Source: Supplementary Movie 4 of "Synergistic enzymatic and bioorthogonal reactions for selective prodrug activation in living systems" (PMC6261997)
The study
The authors give cultured cells a small phosphorylated peptide carrying a tetrazine group (compound 2). It is designed to self-assemble into nanofibres once a phosphatase removes its phosphate. Tetrazine can react with molecules caged by trans-cyclooctene (TCO) and release their cargo, either a drug or a dye. They compare cancer cell lines with non-cancer cells.

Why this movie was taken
It shows live HUVECs (human umbilical vein endothelial cells), used as normal cells, in parallel with similar imaging of a cancer line. The cells were pre-incubated with 500 µM compound 2 for 6 h and rinsed with PBS; then 50 µM TCO-caged coumarin (TCO-CMR) in PBS was added on the confocal microscope stage and imaging began immediately, with no further wash. Grey is the transmitted-light view; blue is coumarin, which fluoresces little while caged and brightly once released. Single panel, no red ER tracker channel evident in the frames provided. 30 frames; frame interval, total duration and scale are not stated.

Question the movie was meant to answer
Does coumarin fluorescence develop in these cells after the caged dye is added, and if so when, where and how strongly?

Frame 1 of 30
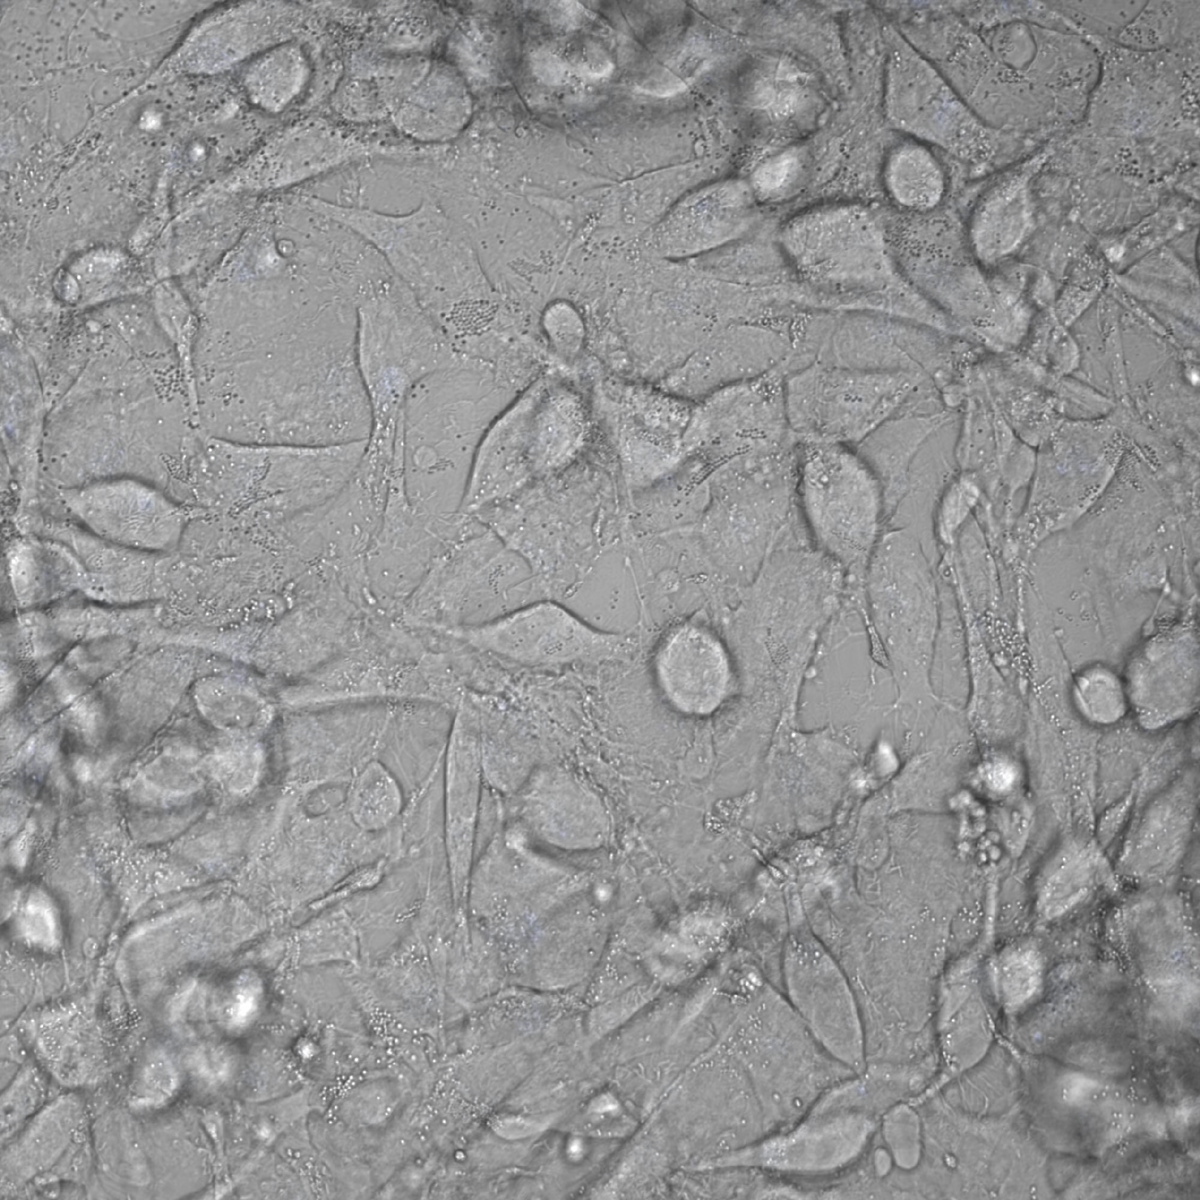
These endothelial cells show almost no coumarin fluorescence as imaging starts, so the caged dye is only just reaching them or has not arrived yet. HUVECs normally line vessels as a flat, adherent sheet. Here many lie thinly spread, with granules (probably vesicles and lipid droplets) around their nuclei, while others are spindle-shaped, rounded or piled into clumps, so the culture is uneven. The rounded cells could be dividing, loosely attached or stressed; one, on a long thin process, already carries a cluster of blebs. A single frame cannot say whether six hours of peptide contributed.

The chemistry depends on how much tetrazine the cells kept through the rinse. Phosphatases, on the cell surface or inside, can strip the phosphate from compound 2, making it less soluble and prone to assemble into fibres that hold tetrazine in or on the cell. TCO-CMR arriving from the medium would react with that tetrazine, and the adduct would then eject bright coumarin. Signal therefore reports retained tetrazine together with dye entry and release, not phosphatase activity alone.

At present only faint specks show, over the granular cytoplasm of some spread cells, and the cell-free gaps look dark. They could be the earliest release, residual fluorescence of the caged dye, or autofluorescence from NADH or lysosomes. A steady rise would rule out autofluorescence as the main source, but could still come from either uncaging or uptake of caged dye.

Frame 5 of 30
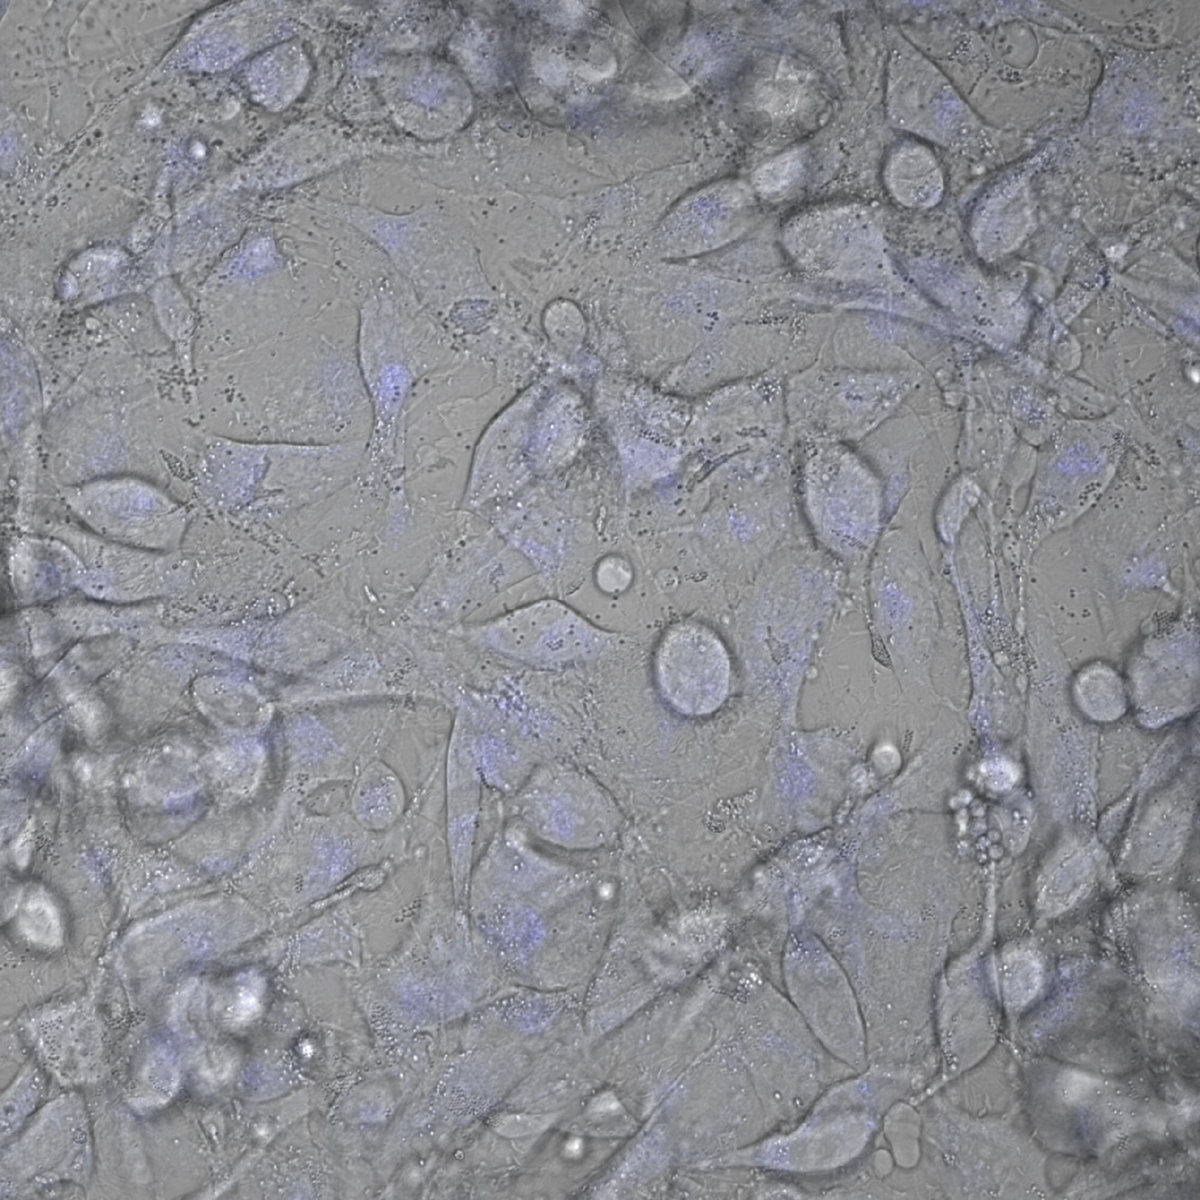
The endothelial cells are now gaining coumarin fluorescence, so dye is reaching them and at least some is probably being uncaged. Nearly every spread cell brightens, first quickly and then more gradually, while cell-free gaps stay dark. Signal collects in granular cytoplasm beside the nucleus, with weaker, more diffuse signal in many rounded cells. This steady rise is what release by retained tetrazine would give, perhaps on peptide held in perinuclear endosomes, lysosomes or ER. Freed coumarin could also partition into those membranes, so the bright spot need not be where release happens. Caged dye accumulating with its residual fluorescence remains possible; only cells without peptide would separate the two.

A brief disturbance early in the interval brought in a smooth rounded body, less than half as wide as the oval cell near it, so probably a loose fragment or shrunken dead cell. Signal appeared only in the part scanned after that disturbance. The dye therefore probably arrived then, which makes the first frame a pre-dye baseline and its specks mainly autofluorescence. The attached cells keep their shapes, so no acute toxicity is evident.

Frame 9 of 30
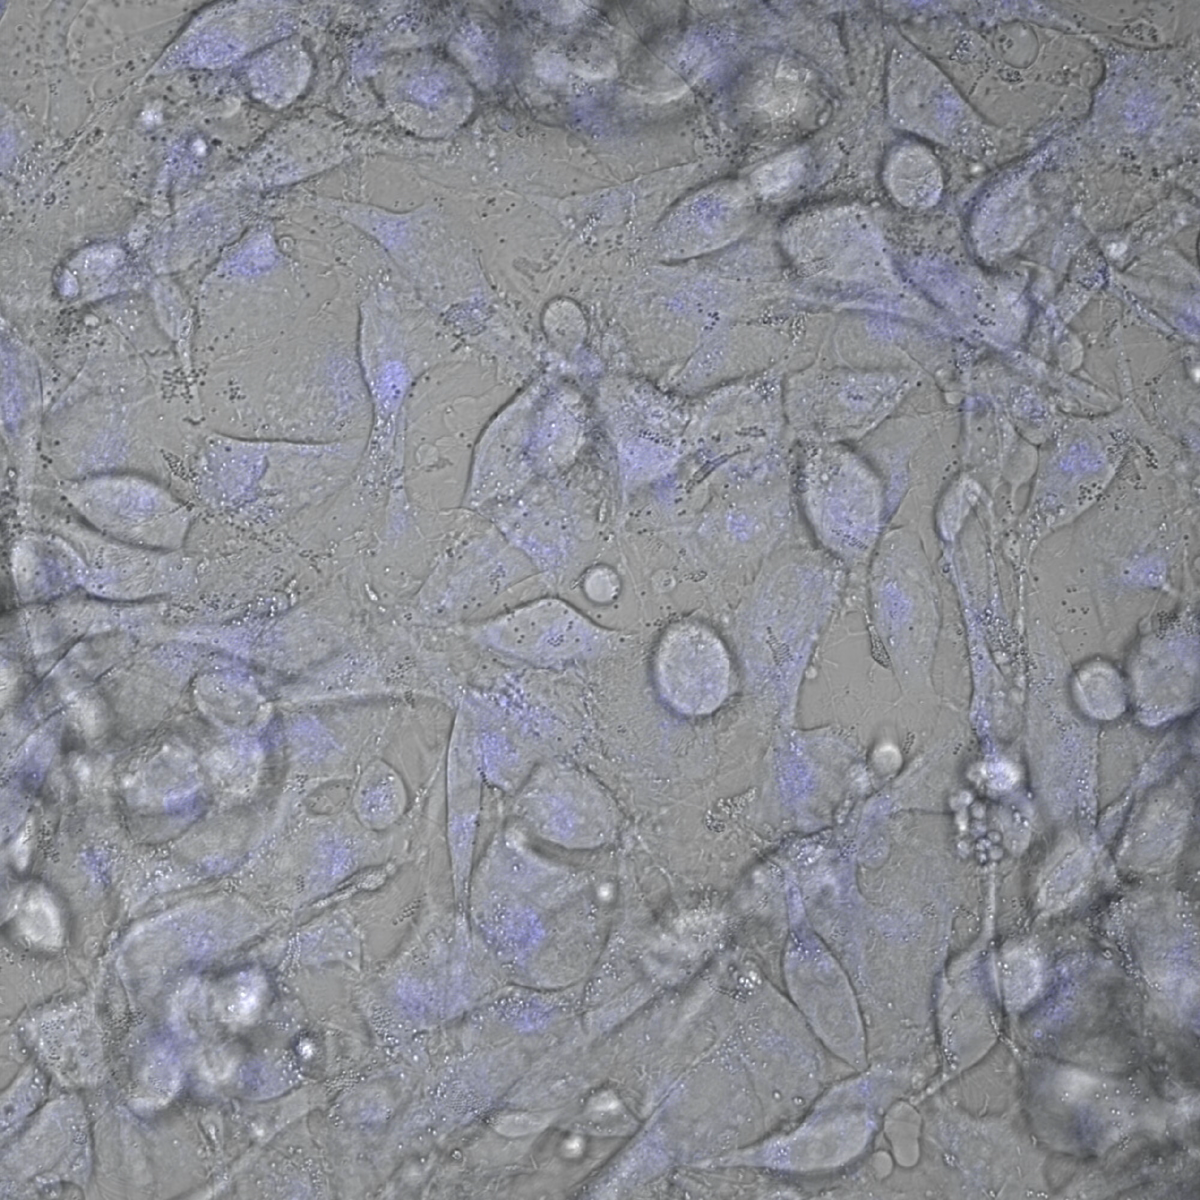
The endothelial cells keep gaining coumarin, by about 40% over this interval, but each step adds less than the one before, as though the early burst of dye entry and reaction is giving way to a slower step. The same perinuclear patches brighten, including overlapping spread cells, where stacked cytoplasm also adds signal, and no new compartment lights up. In other work, tetrazine and TCO join quickly while cargo release from the adduct can take hours, depending on the tetrazine (PMC9804162), so lagging release could set this pace. A small retained tetrazine pool or slow dye entry would look similar, as would caged dye simply building up.

Gaps between cells stay dark, so fluorescent coumarin accumulates in cells rather than in the medium; any that leaks out would be strongly diluted. The signal remains weak, consistent with HUVECs holding little peptide, though this movie alone cannot make that comparison. Attached cells keep their outlines and show no new blebbing, while the small rounded body drifts a little, so it is loose.

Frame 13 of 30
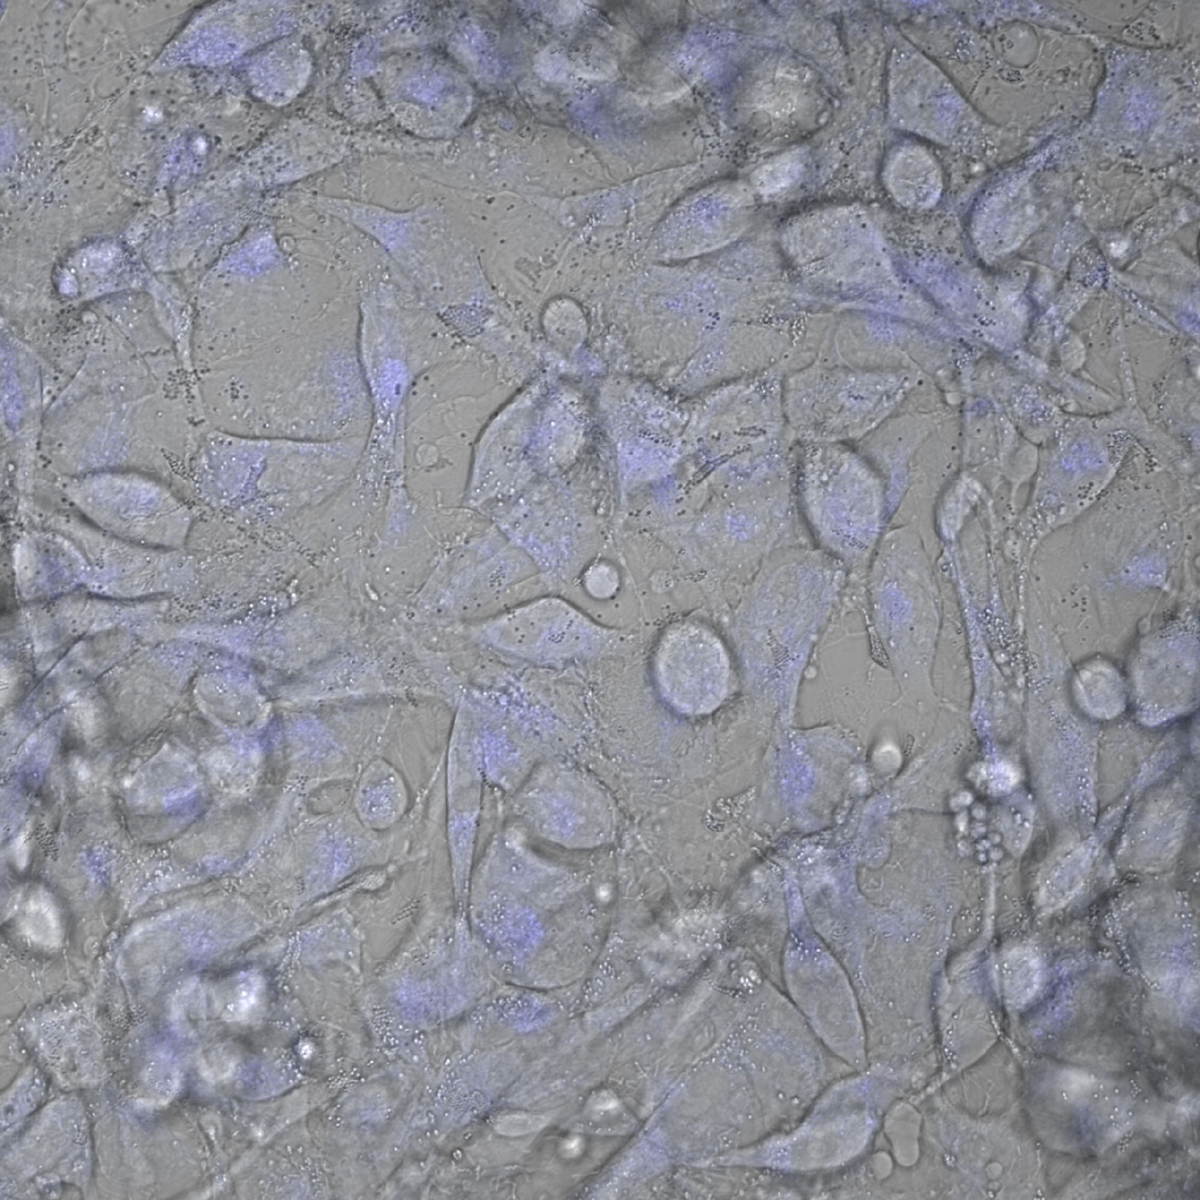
The endothelial cells are still gaining coumarin, but at their slowest pace so far: about 15% over this interval, shared by nearly all cells. The same perinuclear patches in spread cells and the weaker haze in rounded cells brighten together, and no new compartment or late-responding group of cells appears. Gaps stay dark.

Caged dye was not washed out, so a falling rate suggests that the cells have used up much of a small tetrazine pool, that dye supply is limiting, or that leakage, export or bleaching now offsets part of the release. Caged dye partitioning into membranes would also slow as it neared equilibrium. Because the signal has not levelled off, slow cargo ejection remains possible too.

One thin spread cell next to the dense clump at the edge of the field does change. A small clear rounded body appears over it early in the interval, and a larger one joins it by the current frame. They are probably membrane blebs or swelling vacuoles, an early sign of local stress. Other attached cells keep their outlines, so the peptide, dye or PBS is not causing visible widespread damage.

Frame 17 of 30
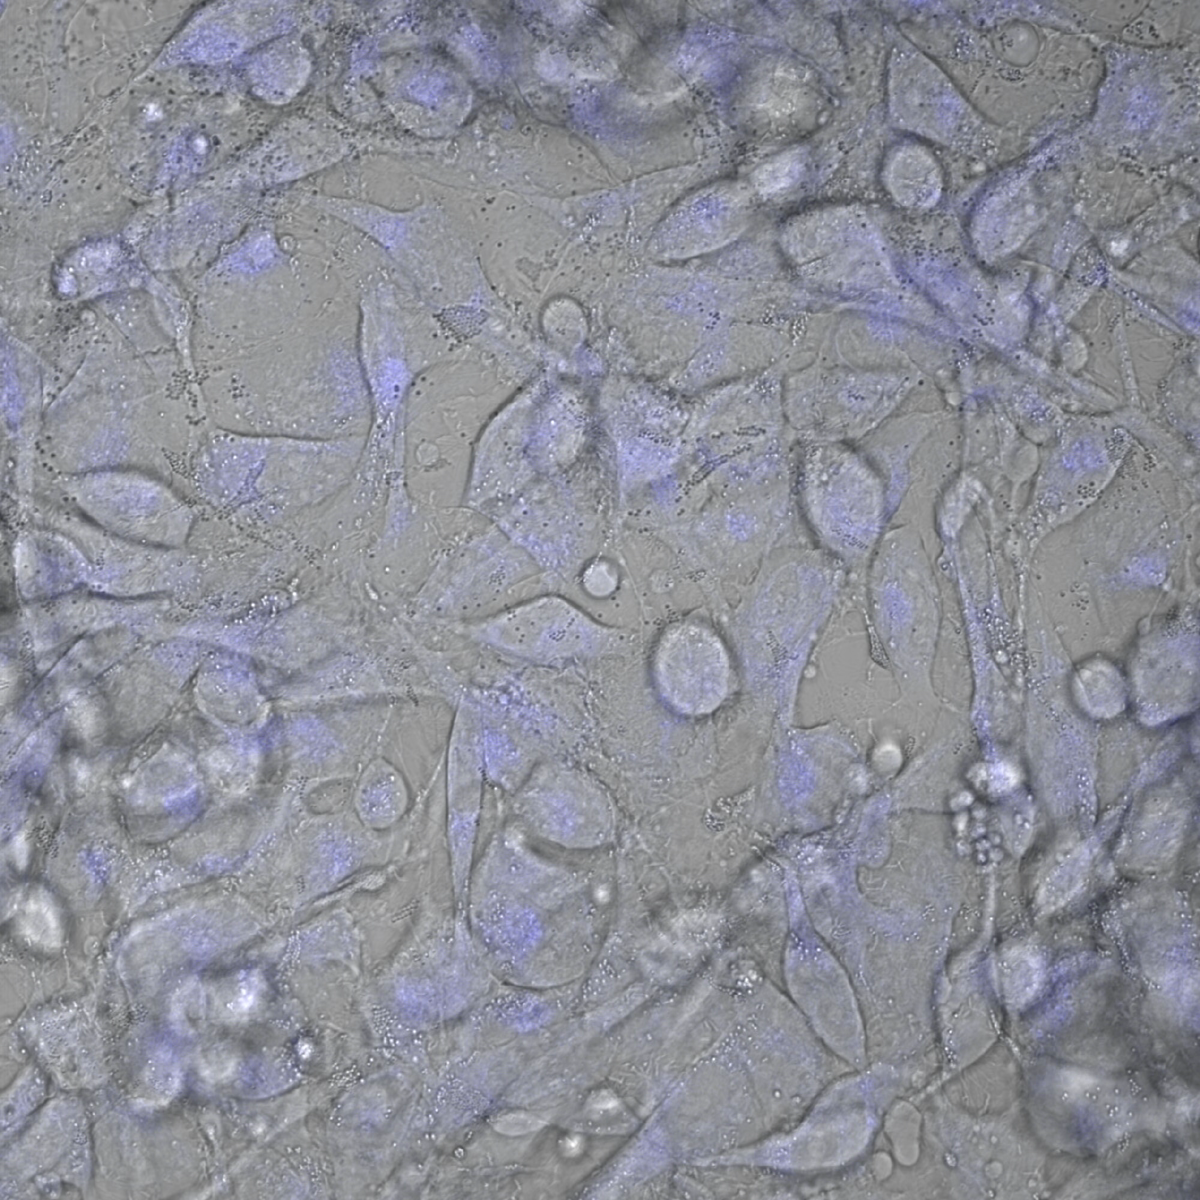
The endothelial cells keep adding coumarin at a low, steady pace, about 13% over this interval, with gains across nearly all the culture. The slowing seen earlier has stopped and the last steps are slightly larger, so the signal is not settling toward a fixed level. A tetrazine pool that is simply running out, or caged dye merely equilibrating, should keep slowing. Continuing release, or continuing dye supply that outpaces export and bleaching, fits better. Perinuclear patches stay strongest, so the fluorescent dye is well retained, probably by partitioning into organelle membranes.

One cell on a long, thin process carries a grape-like cluster of blebs, which looks like a dying cell. The cluster was there before the dye reaction and does not visibly grow, so it cannot be attributed to it. The thin spread cell by the dense clump, however, gains several more small clear bodies. They stay in place over the cell once they appear, which favours blebs or swelling vacuoles over drifting debris. Whether peptide, dye or time in PBS causes this cannot be told here, and most other spread cells keep their edges.

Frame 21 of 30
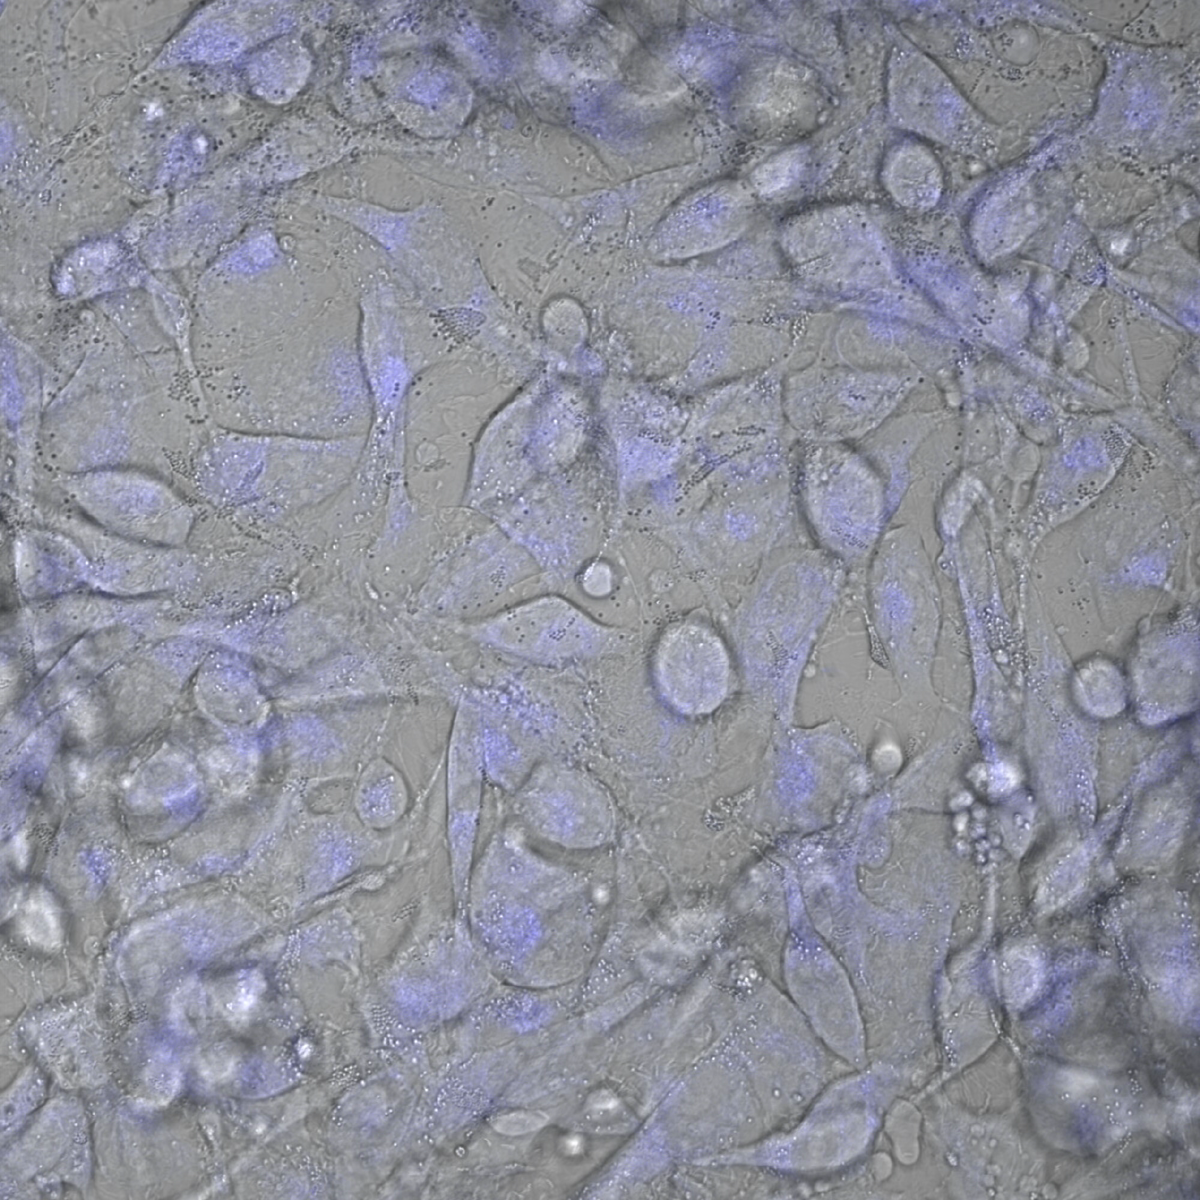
The endothelial cells are gaining coumarin faster again, about 20% over this interval and at nearly twice the pace of the previous one. Almost all cells take part, and the transmitted-light detail stays equally sharp, so a focus change is an unlikely cause; a slow change in illumination cannot be excluded. Patches beside nuclei stay strongest and cell-free gaps remain dark, but rounded cells and diffuse cytoplasm gain proportionally more than the brightest patches.

A single retained tetrazine pool running down would give an ever slower rise. A second upturn therefore suggests that something new is feeding it: more caged dye reaching the cells, membranes becoming more permeable in PBS, or tetrazine in a less accessible store being reached. Greater entry of weakly fluorescent caged dye would do the same without any extra uncaging.

Most spread cells keep their edges and thin processes, and the blebbed cell gains no obvious new blebs. The thin spread cell by the dense clump collects more clear rounded bodies, now a loose group, so its change is progressing. That makes membrane stress worth considering, but only this small area shows it, whereas the coumarin upturn is widespread.

